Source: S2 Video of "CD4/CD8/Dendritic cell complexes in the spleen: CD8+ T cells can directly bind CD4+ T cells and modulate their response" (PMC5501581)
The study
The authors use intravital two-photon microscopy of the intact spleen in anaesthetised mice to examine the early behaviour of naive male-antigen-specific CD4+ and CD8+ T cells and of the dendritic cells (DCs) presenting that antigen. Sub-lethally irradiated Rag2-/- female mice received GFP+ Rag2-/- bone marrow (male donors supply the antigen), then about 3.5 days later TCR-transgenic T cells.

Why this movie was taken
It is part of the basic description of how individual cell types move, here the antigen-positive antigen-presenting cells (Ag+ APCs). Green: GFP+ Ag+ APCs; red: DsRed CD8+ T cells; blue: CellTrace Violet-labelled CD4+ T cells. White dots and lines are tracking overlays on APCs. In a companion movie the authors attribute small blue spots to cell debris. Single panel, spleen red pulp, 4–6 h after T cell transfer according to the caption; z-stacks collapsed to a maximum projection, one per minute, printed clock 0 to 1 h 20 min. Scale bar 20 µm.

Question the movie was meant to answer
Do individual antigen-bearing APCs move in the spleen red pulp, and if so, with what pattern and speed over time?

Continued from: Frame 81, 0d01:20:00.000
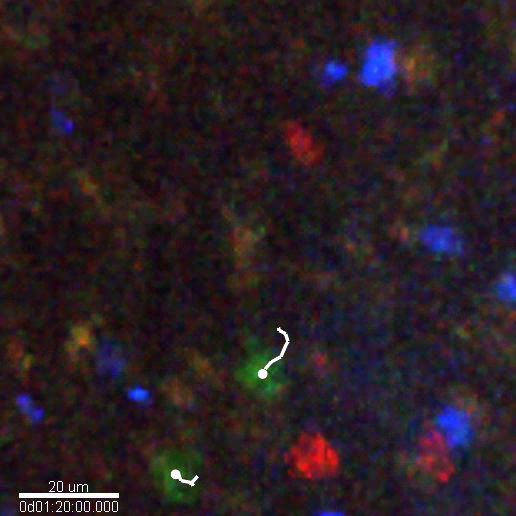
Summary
The splenic red pulp is a blood-filtering mesh in which T cells and antigen-bearing myeloid cells share space. A T cell must touch an APC to read its antigen, so encounters depend on both partners' movement. Two tracked GFP+ APCs, which may or may not be dendritic cells (the T-cell-bound ones in two companion movies are larger, with processes), mostly reshaped in place for the first half hour. The dimmer one moved off at 34–38 min, then paused. The brighter one stretched and relocated at 45–53 min, then crawled as a whole cell at 54–56 min, its front extending before its rear drew in. The dimmer one ran at about 59–70 min and stopped; the brighter one crawled again at 75–80 min. Actin protrusion, rear release and actomyosin contraction probably drive these steps, though none is labelled. Some CD4+ and CD8+ T cells crawled faster, often 5–9 µm/min, while others stayed confined; other intravital work also finds most red-pulp T cells rounded and immotile (PMC7237890). No T cell came within about 4 µm of either tracked APC. A third GFP+ cell showed briefly at the field's edge at 70–73 min, with a CD8+ process about 1 µm away at 70 min.

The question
Yes, these two APCs move, by stop-and-go crawling. Pauses near drift level alternate with runs of about 1–5 µm/min. From 0 to 80 min each tracked centre shifts about 33–34 µm net (roughly 0.4 µm/min). Removing the field's own drift, about 9 µm in total, leaves about 34 and 37 µm, so the travel is real. Minute-to-minute speed averages about 1.2 µm/min as tracked and 0.9–1.0 after drift removal, part of it jitter. Most net travel follows 43 min. The gap between the APCs changes from about 25 to 29 (34 min), 33–34 (43 min), 17 (56 min), 34 (74 min) and 27 µm (80 min), which drift common to both cannot explain. The clearest frames are 34–38, 54–56 and 65–67 min. For comparison, CD11c-reporter cells in the subcapsular red pulp were largely non-motile while extending and retracting dendrites, over up to 20 minutes (PMC3063765), which resembles only the pauses here. The movie answers partly: movement and pattern are clear for two cells, but speed is approximate because of projection and dim edges, and two cells cannot represent the population.

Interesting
1. The APCs ran at different times, yet ended with similar net displacement and headings about 15° apart. The similarity survives drift removal, so whole-field motion is not the cause. They could share a chemokine cue or follow the same cord or vessel, or this could be chance. Confidence is low. 3D tracking of many APCs, with stroma labelled and chemokine receptors blocked, would test it.

2. One CD4+ cell kept CD8+ company twice: the lower CD8+ cell stayed against or over it from 0 to 35 min, and the upper one joined it from 70 to 80 min. No GFP+ APC lay between them, though a mixed-channel structure sat beside the second pair. They might share a niche, exchange signals or meet at an unlabelled presenting cell. I am fairly sure of proximity, unsure of contact. Unprojected stacks, T cells lacking male-antigen specificity and calcium reporters would help.

3. A CD4+ cell 2–3 µm from a bright, probably autofluorescent macrophage at the start closes up and stays against it from about 50 to 80 min, overlapping it at 68 min. The macrophage signal also becomes smaller and brighter from about 20 to 36 min and fades after 68 min, from a change of shape or depth. The T cell could be reading antigen taken up from male cells, or simply be trapped. Confidence is low. Macrophage labelling, antigen-free recipients and MHC class II blockade would distinguish these.

